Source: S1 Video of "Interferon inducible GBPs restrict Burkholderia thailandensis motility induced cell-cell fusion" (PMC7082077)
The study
The authors infect mouse bone marrow-derived macrophages with this intracellular bacterium, which can cause host cells to fuse, and test what interferon signalling and guanylate-binding proteins (GBPs) do during infection.

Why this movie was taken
It shows unprimed wild-type macrophages, for comparison with a companion movie of macrophages lacking several GBPs. Cells were stained with either CellTrace Far Red or CellTrace Violet (cytosolic dyes, apparently shown red and blue), mixed 1:1 and infected (multiplicity 5). Cytoplasm carrying both dyes would indicate mixing between cells. Sytox Green, added after the final washes with kanamycin, stains nuclei of permeabilized cells; over blue it looks cyan. The bacterial strain is listed as GFP-positive, but whether bacteria are visible here is not stated. Single panel, confocal fluorescence over a grey transmitted-light (DIC) image. Caption interval: 45 min per image; whether each of the 65 file frames is one time point is unsure. No clock or scale bar is seen in the frames supplied.

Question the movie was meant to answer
How do the two dyes, the Sytox Green signal and the cells' appearance behave over time in infected wild-type macrophages?

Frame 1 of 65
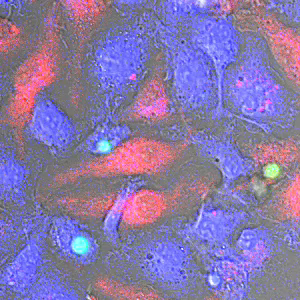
These are bone marrow-derived macrophages, spread phagocytes that each normally keep their own plasma membrane and cytoplasm. CellTrace binds covalently to proteins inside the cell, so each dye population should stay single-labelled unless cytoplasms join or one cell takes up another's material. From other work, *B. thailandensis* escapes its phagosome, moves on host actin and uses a type VI secretion system to fuse neighbouring host membranes. Interferon-induced GBPs can oppose this by attacking the bacteria or their actin motility. These wild-type cells were not primed, so any GBP response must probably build up through interferon made during infection. Sytox adds a second readout, marking nuclei once the membrane is breached, as in pyroptosis.

At the start the layer is mostly intact. Far Red and Violet cells lie side by side, flat or elongated with thin processes, and nearly all carry one dye diffusely. Several Violet cells hold discrete Far Red spots, which more likely reflect engulfed fragments or vesicles than fusion, since the dye has not spread through the cytosol. A few cells with weak dual signal could be overlapping. Three compact, round nuclei are strongly Sytox-positive, so a few cells have already died, or their corpses have been engulfed. No bacteria can be identified with confidence.

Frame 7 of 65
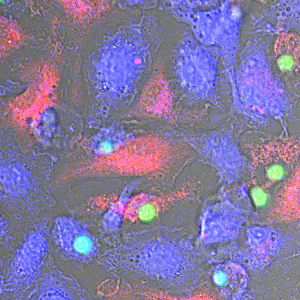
Individual macrophages are now dying by membrane rupture, one at a time, while their neighbours stay intact. Sytox-positive nuclei rise from three to about seven. The clearest case is the lower of the two central Far Red cells: its smooth cytosolic dye abruptly turns patchy and its nucleus stands out as a round body, then Sytox fills that nucleus by the next frame. A Far Red cell at the upper right follows the same course almost simultaneously. Soluble labelled protein probably leaks out through the breached membrane, leaving dye on retained organelles and cytoskeleton. This fits pyroptosis, a known macrophage response to cytosolic bacteria, but other lytic death would look similar. A nucleus beside an earlier corpse stained more gradually.

A Violet cell touching a Far Red neighbour abruptly shrinks and dims in the last frame without Sytox; it may be dying or being engulfed. No cell gains diffuse dual label, so there is no convincing fusion yet.

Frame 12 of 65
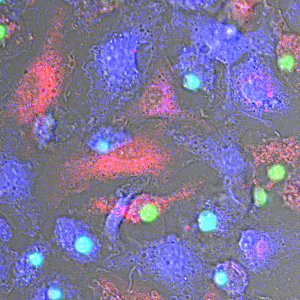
Lytic death has spread through both dye populations, and one Far Red macrophage at the top edge may first have fused. Within a single frame (frame 8) its diffuse Violet signal doubles while its Far Red is nearly unchanged and its outline is kept. Far Red then falls to about a quarter by frame 9 as Violet stays, and both are largely lost at frame 11. Two cytosols joining, with dilution into a larger Violet partner beyond the edge, would give this sequence; a Violet cell sliding across is possible because no partner is in view.

Elsewhere cells die one at a time. Five more nuclei become Sytox-positive, four in Violet cells and one in a Far Red cell, raising the total to about twelve. A Far Red cell at the right edge also loses its smooth dye over frames 10-11 with its nucleus out of view, so nuclei undercount the deaths. The clearest case is a ruffling Violet macrophage that keeps an active edge until it collapses around a faintly stained nucleus, bright one frame later. Such sudden failure fits pyroptosis, though the effector is not shown. Its Far Red spot is left beside the corpse, supporting an engulfed particle. In the surviving Violet cell next to it, Far Red gathers into a compact patch near the nucleus, probably endolysosomal cargo. The shrunken Violet body stays Sytox-negative.

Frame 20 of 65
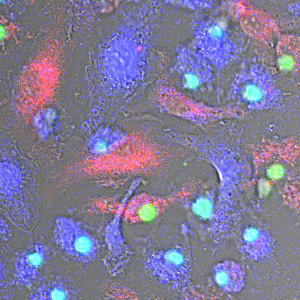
Lysis continues as separate events, and all four newly stained nuclei are in Violet macrophages, bringing the total to about sixteen. Far Red cells at the bottom edge also change from smooth to granular by frame 15, with their nuclei out of view, so Violet cells are not the only ones dying. The upper-right Violet cell goes first, followed by its lower-right counterpart. The large upper cell and the lower central cell follow almost together, and all end as shrunken remnants.

The first two carried internal Far Red, and in both it disappears before the nucleus stains fully. The upper-right cell loses its spots in frame 14, when Sytox is barely above background, and is bright in frame 15; the lower-right cell loses its patch in frame 15 and first stains in frame 16. The endolysosomes holding this cargo therefore probably failed before or as the plasma membrane did, although rounding out of focus could contribute.

Survivors remain motile. The upper central Far Red macrophage elongates past the corpses, and a Violet cell extends down against one, displacing it, perhaps as early efferocytosis. An older nucleus at right gradually loses Sytox while its pale body stays visible in transmitted light, so lifting out of focus is as likely as DNA breakdown. Overlapping Far Red and Violet cells in view keep separate cytosols.

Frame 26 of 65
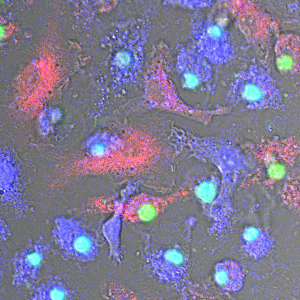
Lysis has slowed to one clear new death, in the large Violet macrophage left of the upper corpses. Its cytoplasm first contracts and turns granular while its Far Red spot vanishes. One frame later most diffuse dye is lost and Sytox faintly marks the nucleus. That sequence fits membrane rupture with leakage of soluble labelled protein, leaving granules across its former footprint. Its nucleus brightens only slowly over the next frames, perhaps because DNA is already altered or Sytox is limiting.

The Violet cell at the left edge has also retracted its broad margin without Sytox, so it could be next to die or simply moving. The faded old nucleus at right slides up over its bright neighbour by frame 24, so it is a loose body above the layer, which favours loss of focus over DNA breakdown.

Survivors still have working actin: the upper central Far Red macrophage repolarizes and probes between corpses, and the Violet cell to its lower right throws out fresh ruffles. Violet patches in the Far Red prober are uneven, probably overlap or ingested debris. The Far Red cell below remains pressed against a Violet corpse, possibly starting efferocytosis. No living pair in view newly shares diffuse dye.

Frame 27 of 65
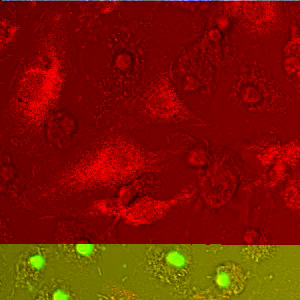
Nothing can be concluded about the macrophages at this moment. This frame is damaged, missing Violet throughout and Sytox above the lower strip, and its cell positions do not continue from the frame before: they belong to another part of the recording. The apparent compaction of the upper Far Red prober, the Violet cell rounding into a disc, the rise of the corpse nucleus beside it and the slender Violet cell's body lying above the dead Far Red cell are therefore not events of this interval.

The last reliable state remains the previous frame, with about sixteen stained nuclei, motile survivors, a retracting Sytox-negative Violet cell at the left edge, and a Violet corpse pressed against the central Far Red macrophage. Neither death nor fusion can be scored here.

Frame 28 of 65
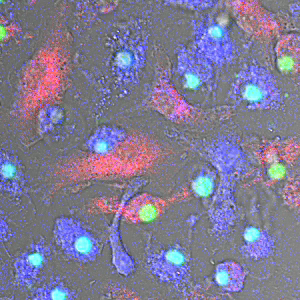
The left-edge Violet macrophage has now lysed: Sytox fills its rounded nucleus, so the retraction seen in the preceding intact frames did lead to death. It is the one clear addition since frame 26, and deaths remain scattered.

The right Violet macrophage stays Sytox-negative, keeps diffuse dye and reaches up between its neighbours with a broad, ruffled process. The round corpse nucleus at its flank has shifted slightly upward along it, probably tugged by this cell. The granular Violet patch at its lower end is probably the cytoplasm left by that corpse rather than part of the living cell, since it has the coarse texture of the lysed cells and lies where the earlier ruffling cell collapsed. The slender Violet cell keeps its body below the dead Far Red cell and has stretched further downward, with a thin process still lying across it.

The upper Far Red prober keeps two processes around a Violet corpse. Its Violet signal is concentrated in a compact patch near the nucleus, favouring ingested corpse material over overlap or shared cytosol. The shrunken Violet body stays against the left Far Red cell without Sytox, perhaps early efferocytosis. No new pair shares diffuse dye.

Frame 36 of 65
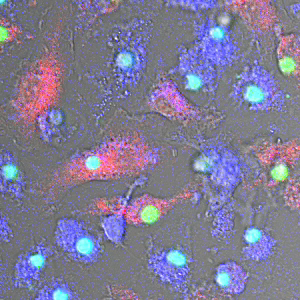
Killing has paused and surviving macrophages are now clearing corpses: no new nucleus takes up Sytox, while the central Far Red macrophage engulfs the Violet corpse pressed against it, confirming the suspected efferocytosis. Within one frame the corpse's Violet material moves into the Far Red cell amid dark, vacuole-like gaps, then settles toward its far end. The Sytox-positive nucleus stays behind at the margin and is drawn in later. The eater keeps its Far Red dye and a separate unstained nucleus, so the bright nucleus is probably cargo, not its own death. The dual label therefore reflects phagocytosis rather than fusion.

The Violet cell at right pulls a round corpse nucleus against itself as its Sytox fades and the body turns refractile, perhaps through loss of focus or DNA digestion. The granular patch below this cell stays fixed while the cell body moves, as expected of a corpse remnant.

The slender Violet cell shuttles its body up and back down across the dead Far Red cell, still alive and motile.

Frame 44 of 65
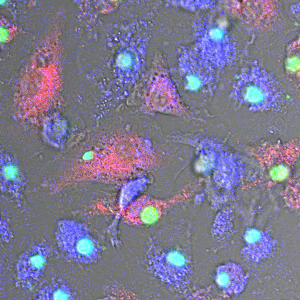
The central Far Red macrophage is now breaking down the corpse it ate, while no further cell takes up Sytox. From frame 38 to 44 the engulfed nucleus shrinks to a little over a third of its area, from a full disc to a small, still bright body, whereas the nuclei of uneaten corpses keep their size. That contrast points to compaction and digestion in a phagolysosome, probably by acid hydrolases and DNase II, an enzyme of phagocytic DNA digestion in other work (PMC3596287), though neither is shown here. The eater stays spread and motile, with its own nucleus unstained and only a small Violet patch at its far end, so the dual label still reads as cargo.

The slender Violet cell moves its body up across the dead Far Red cell, back down, then up again, keeping a process on each side. It behaves like a cell held at a narrow waist, with contractility and protrusion alternating between its two ends.

The upper Far Red prober repolarizes upward between corpses, with dark vacuoles and Violet cargo inside. The shrunken Violet body rounds up beside the left Far Red cell, still Sytox-negative. No new pair shares diffuse dye.

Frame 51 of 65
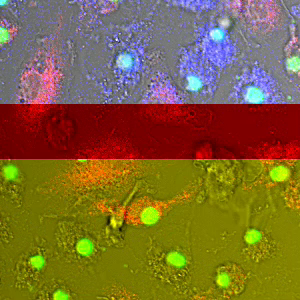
Clearance continues, and the one new Sytox uptake is in a cell already failing. The shrunken Violet body beside the left Far Red macrophage acquires a dim stained nucleus at frame 45 that brightens through frame 50. Having stayed small and Sytox-negative for so long, it probably underwent late, secondary membrane failure rather than prompt pyroptosis.

The right Violet macrophage extends toward the granular remnant below it. In frame 49 the remnant is gone from its place and the cell is compact, with a granular Violet rim along its lower side. This supports the corpse-remnant reading and suggests engulfment, though same-dye cargo cannot be traced with certainty. The neighbouring corpse nucleus alternates between pale and Sytox-bright, so shifting focus explains its earlier fading better than DNA digestion.

The slender Violet cell shifts its body down across the dead Far Red cell by frame 50. The upper Far Red prober stays motile and heavily vacuolated, perhaps from digesting cargo. The damaged lower part of frame 51 repeats frame 50, so its Violet loss and its cell positions report nothing new. No new pair shares diffuse dye.

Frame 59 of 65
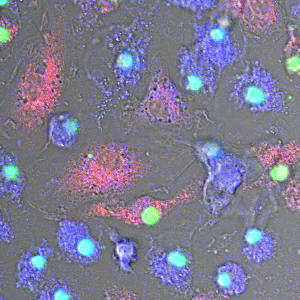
Corpse clearance is nearing completion in the central Far Red macrophage, and no further nucleus takes up Sytox. The engulfed nucleus dwindles from a small oval to a dot while uneaten corpse nuclei keep their size, strengthening the case for phagolysosomal digestion. The eater stays spread, with its own nucleus unstained.

The slender Violet cell stops shuttling across the dead Far Red cell. Its body rounds up below, respreads, then withdraws its upper process entirely, ending small and spiky-edged. Contractility has probably pulled the trailing end free. It remains Sytox-negative, so this could be release or contraction before death.

The right Violet macrophage extends, partly withdraws and re-extends a ruffled lower margin, still holding the corpse nucleus at its upper edge. The upper Far Red prober briefly ruffles upward but keeps its vacuoles. Its Violet looks more dispersed, but its overall Violet level has not risen and similar speckle covers the dead Far Red cell, so this is weak evidence of mixing.

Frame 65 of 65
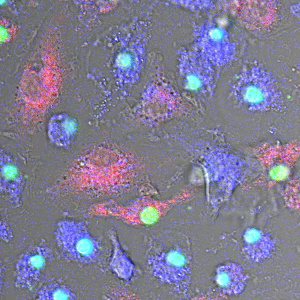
Surviving macrophages end the movie still motile and separate, with no new Sytox uptake. The slender Violet cell stays compact and spiky through frame 61, then by frame 62 respreads into a teardrop with a thin upper process. Its rounding was therefore a reversible contraction, not the prelude to death I had considered.

The right Violet macrophage slides its corpse from its upper edge along its left side. The corpse turns refractile and loses visible Sytox, probably because it is lifted out of focus, and in frame 65 it still lies at the margin while ruffles spread above. This suggests handling without completed engulfment.

The Sytox-positive Far Red corpse at the upper right edge disappears whole between frames 63 and 64, so it probably detached or was pulled away by an unseen cell.

The central eater retains only a dot of engulfed nucleus. In the upper Far Red prober, Violet again gathers unevenly beside the nucleus, favouring cargo over mixing. Across the movie, lysis came cell by cell and slowed, then clearance dominated. The one candidate for fusion was the top-edge Far Red cell that briefly carried both dyes early on and was soon lost; no survivor became a mixed, multinucleated cell.

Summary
Macrophages infected with *B. thailandensis* can die by membrane rupture, fuse, or survive and clear corpses. Each dye reports the integrity of its own cell's cytoplasm. Times assume one 45-min interval per frame, which is unconfirmed. Frame 27 and the lower part of frame 51 are damaged copies of frames 49 and 50 and are not used.

At frame 1 (0 h) most cells were intact, with single-label cytosol and three Sytox-positive nuclei. By frame 12 (about 8 h) about twelve were positive, and by frame 20 (about 14 h) about sixteen; some edge cells also died with nuclei out of view. Cells of both dyes lysed one at a time, losing smooth cytosolic dye as Sytox entered. This fits pyroptosis, the main death pathway of wild-type macrophages with this bacterium in other work (PMC8262894), though no effector is shown. The last clear lysis of a spread cell came by frame 28 (about 20 h).

Survivors then dominated. From frame 29 to 36 (21-26 h) the central Far Red macrophage engulfed a Violet corpse, whose nucleus was a dot by about frame 59 (43 h). A shrunken Violet body became Sytox-positive late, from frame 45 (33 h). Remaining cells stayed motile and separate.

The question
The dyes stayed in separate cells with one candidate exception. A Far Red cell at the top edge doubled its diffuse Violet within one frame (frame 8), then lost most Far Red, and both dyes were nearly gone by frame 11. This resembles fusion followed by lysis, but the partner lay outside the field. Other dual labelling followed corpse uptake (frames 29-36) or stayed as patches. Fusion between two cells of the same dye cannot be seen this way, but nuclei stained singly rather than in groups, which argues against large fused cells. Sytox-positive nuclei rose mainly between frames 1 and 20, then plateaued after frame 28.

The companion movie of macrophages lacking several GBPs differs sharply. Far Red and Violet cells merge into large shared bodies from about frame 9, then two clusters of roughly seven or eight nuclei each stain together over frames 16-19, and free rods spread between cells. Here only a few rod-like bodies appear between cells, not confirmed as bacteria. The contrast fits GBPs limiting fusion, but it is one field per genotype.

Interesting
1. The central Far Red macrophage shrinks an engulfed corpse nucleus to about a third of its area between frames 38 and 44, and to a dot by frame 59, while uneaten nuclei keep their size. Phagolysosomal digestion is likely; I am fairly confident of uptake, less of mechanism. Blocking acidification with bafilomycin, or removing DNase II, should preserve the nucleus. Whether the corpse carries bacteria into its eater needs a bacterial reporter.

2. A few macrophages survive after most neighbours lyse (frames 28-65). They may be uninfected, carry fewer bacteria, or have built up interferon-induced defences; kanamycin may also limit new infection. Survival is clear, its cause unknown. Tracking bacterial load and an interferon reporter per cell, with and without interferon-receptor blockade, would separate these.

3. Three Violet cells carrying Far Red cargo lose it one frame before their nuclei clearly stain (frames 14, 15 and 21). Endolysosomes may fail before the plasma membrane does. Confidence is moderate, because rounding out of focus could contribute and the interval is coarse. Galectin-3 and a lysosomal dye imaged in z-stacks at short intervals would show the order.

